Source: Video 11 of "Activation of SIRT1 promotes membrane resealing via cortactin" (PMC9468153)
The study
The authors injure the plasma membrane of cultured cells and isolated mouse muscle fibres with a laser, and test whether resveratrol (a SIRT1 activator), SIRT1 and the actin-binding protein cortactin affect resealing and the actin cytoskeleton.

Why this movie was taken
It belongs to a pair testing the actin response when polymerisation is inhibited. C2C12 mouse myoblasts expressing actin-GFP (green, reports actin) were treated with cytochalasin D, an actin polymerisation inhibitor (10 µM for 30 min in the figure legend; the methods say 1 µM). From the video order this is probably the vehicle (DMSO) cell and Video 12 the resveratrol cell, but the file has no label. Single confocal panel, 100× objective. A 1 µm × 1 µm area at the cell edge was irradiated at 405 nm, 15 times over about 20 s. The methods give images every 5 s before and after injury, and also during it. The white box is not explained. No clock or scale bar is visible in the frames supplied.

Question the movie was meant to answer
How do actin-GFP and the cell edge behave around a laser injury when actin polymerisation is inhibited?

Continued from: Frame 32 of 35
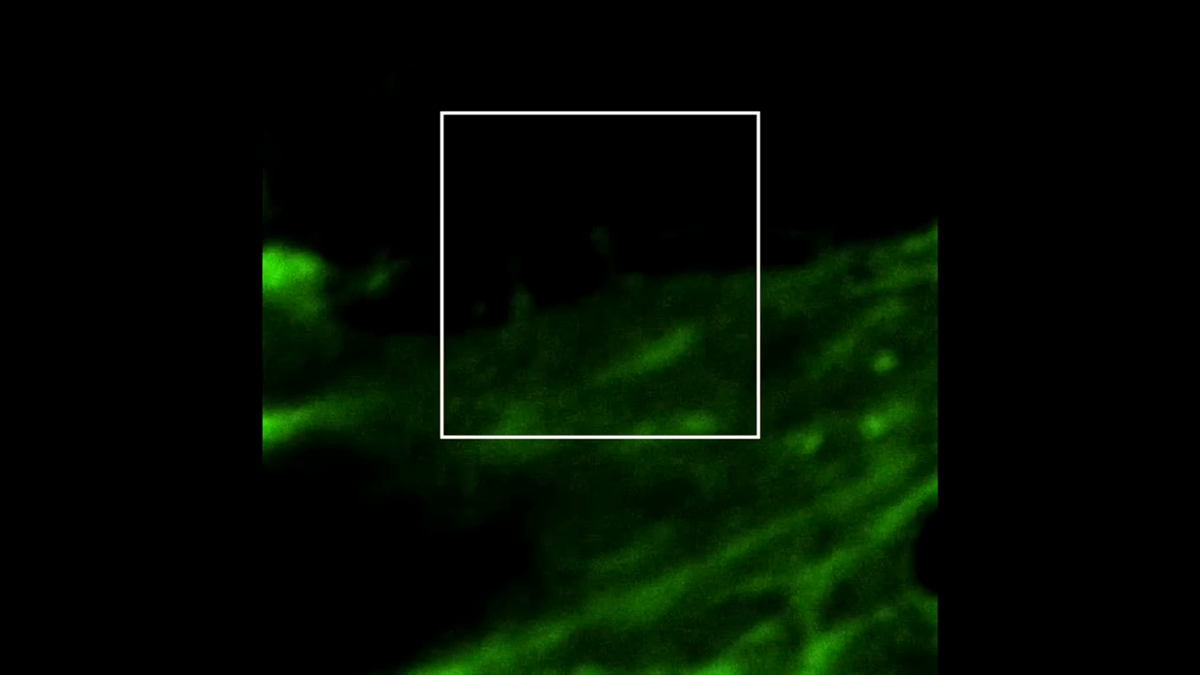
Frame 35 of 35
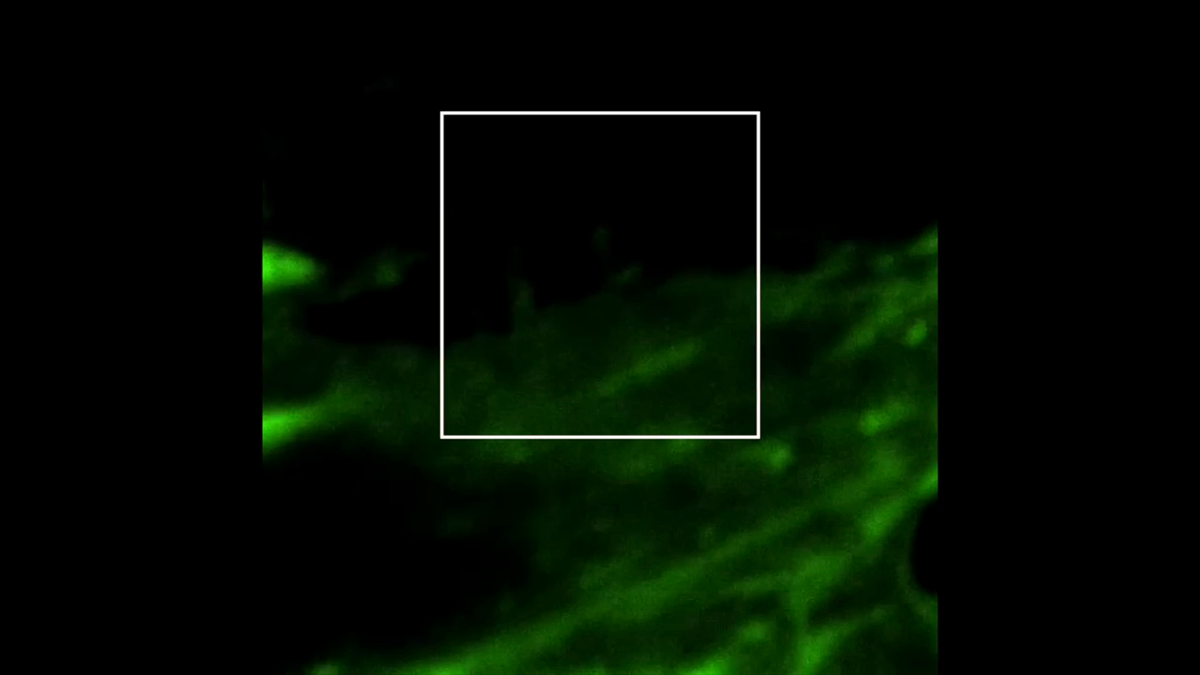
The wounded edge gives way slightly further as the movie ends, with no actin band after about 160 s (if frames are 5 s apart). Mostly in one step midway, the left stump loses its lower part and the hollow undercuts it, while the margin withdraws nearby and leaves a faint strand outside. Such patchy retreat suggests a weakly supported cortex whose attachments fail abruptly, though a focus shift could contribute. On the right, the outer strand frays.

Deeper in, the small round focus near the right strands moves outward and away from the wound, while a lower focus slides leftward and stalls. These opposing movements favour local myosin II pulling on a fragmented network over organised flow toward the injury. The large clump narrows and dims.

Overall, old actin retracts and fragments without visible rebuilding, as expected if cytochalasin D blocks barbed-end growth. Without an undrugged control, that cause is unproven, and actin-GFP cannot show whether the membrane resealed.

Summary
The myoblast supports its free edge with a contractile actin bundle, beaded in frame 1, probably because cytochalasin D caps barbed ends and cables then fragment. Times assume 5 s per frame. Before injury (frames 1–2, about 0–5 s), the edge is continuous while interior clumps rearrange slightly. By frame 3 (about 10 s) the laser has cut the bundle. By frame 4 the stumps have recoiled, the gap has doubled, interior clumps near the wound have lurched toward the left stump, and the faint margin has withdrawn into a hollow. This shows that the bundle was under tension and coupled to the interior. From frames 7 to 32 (about 30–155 s), both sides shorten slowly, as myosin II pulling on old filaments would cause, and the left stump leaves a small, dimly tethered actin focus outside the margin. The margin beside that stump sinks mostly between frames 17 and 27 and is undercut further by frame 35 (about 170 s). It holds across the middle of the hollow and along the inner right strand, but recedes where the outer right strand peels back. Interior clumps fade while long stress fibres persist. No actin band forms at the wound.

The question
With polymerisation inhibited, the edge bundle severs and retracts, the cell margin withdraws, and actin-GFP does not accumulate around the wound over about 160 s (frames 3–35; compare 1, 4, 12 and 35). The haze at the hollow rises by about a fifth at most, then falls. In two other actin-GFP cells of the series with smooth edge cables (Videos 9 and 10), the cut ends stay close together, and in Video 10 actin at the wound roughly doubles relative to remote cytoplasm between frames 3 and 17, so such a build-up would be visible. Video 12, the probable partner of this movie, also retracts widely. These files carry no treatment labels and are single cells, so the difference fits cytochalasin D without proving it; wound severity and cable tension also differ. The time window is short too: in HeLa cells F-actin at much larger laser wounds began rising after 30 s but exceeded its pre-wound level only after 6 min (PMC6636100). The movie cannot show resealing, because actin-GFP does not report membrane integrity, nor by itself any effect of resveratrol.

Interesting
First, the hollow retreats unevenly: the margin stays put in the middle, where no cable is visible, and along the inner right strand, but recedes next to the left stump (frames 12–35). Surviving cables therefore cannot be the only restraint; the actin-poor cytoplasm beside that stump, or fewer adhesions there, may give way more easily. Confidence is high for the pattern, low for the cause. Imaging paxillin, a membrane marker and blebbistatin-treated cells would test it.

Second, a smooth-edged, actin-free space opens beside the deep stress fibres, far from the wound: signal there falls to almost nothing between frames 7 and 17 while the fibres stay put. It occupies more of the view in frames 27 and 35, partly because the tissue around it creeps into the field. It could be a vacuole, or a tear or gap opening as tension shifts. Confidence is high that it opens, moderate that it keeps enlarging, low about its identity. A wider field, a membrane dye, a fluid-phase tracer and unwounded drugged cells would distinguish these.

Third, the large interior clump falls to about a third of its peak signal by frame 35, while the deep stress fibres keep about four fifths of theirs, suggesting different filament stability. Confidence is moderate, since focus may contribute, especially in the last three frames. Z-stacks with a second fluorophore and photobleaching recovery would test it.

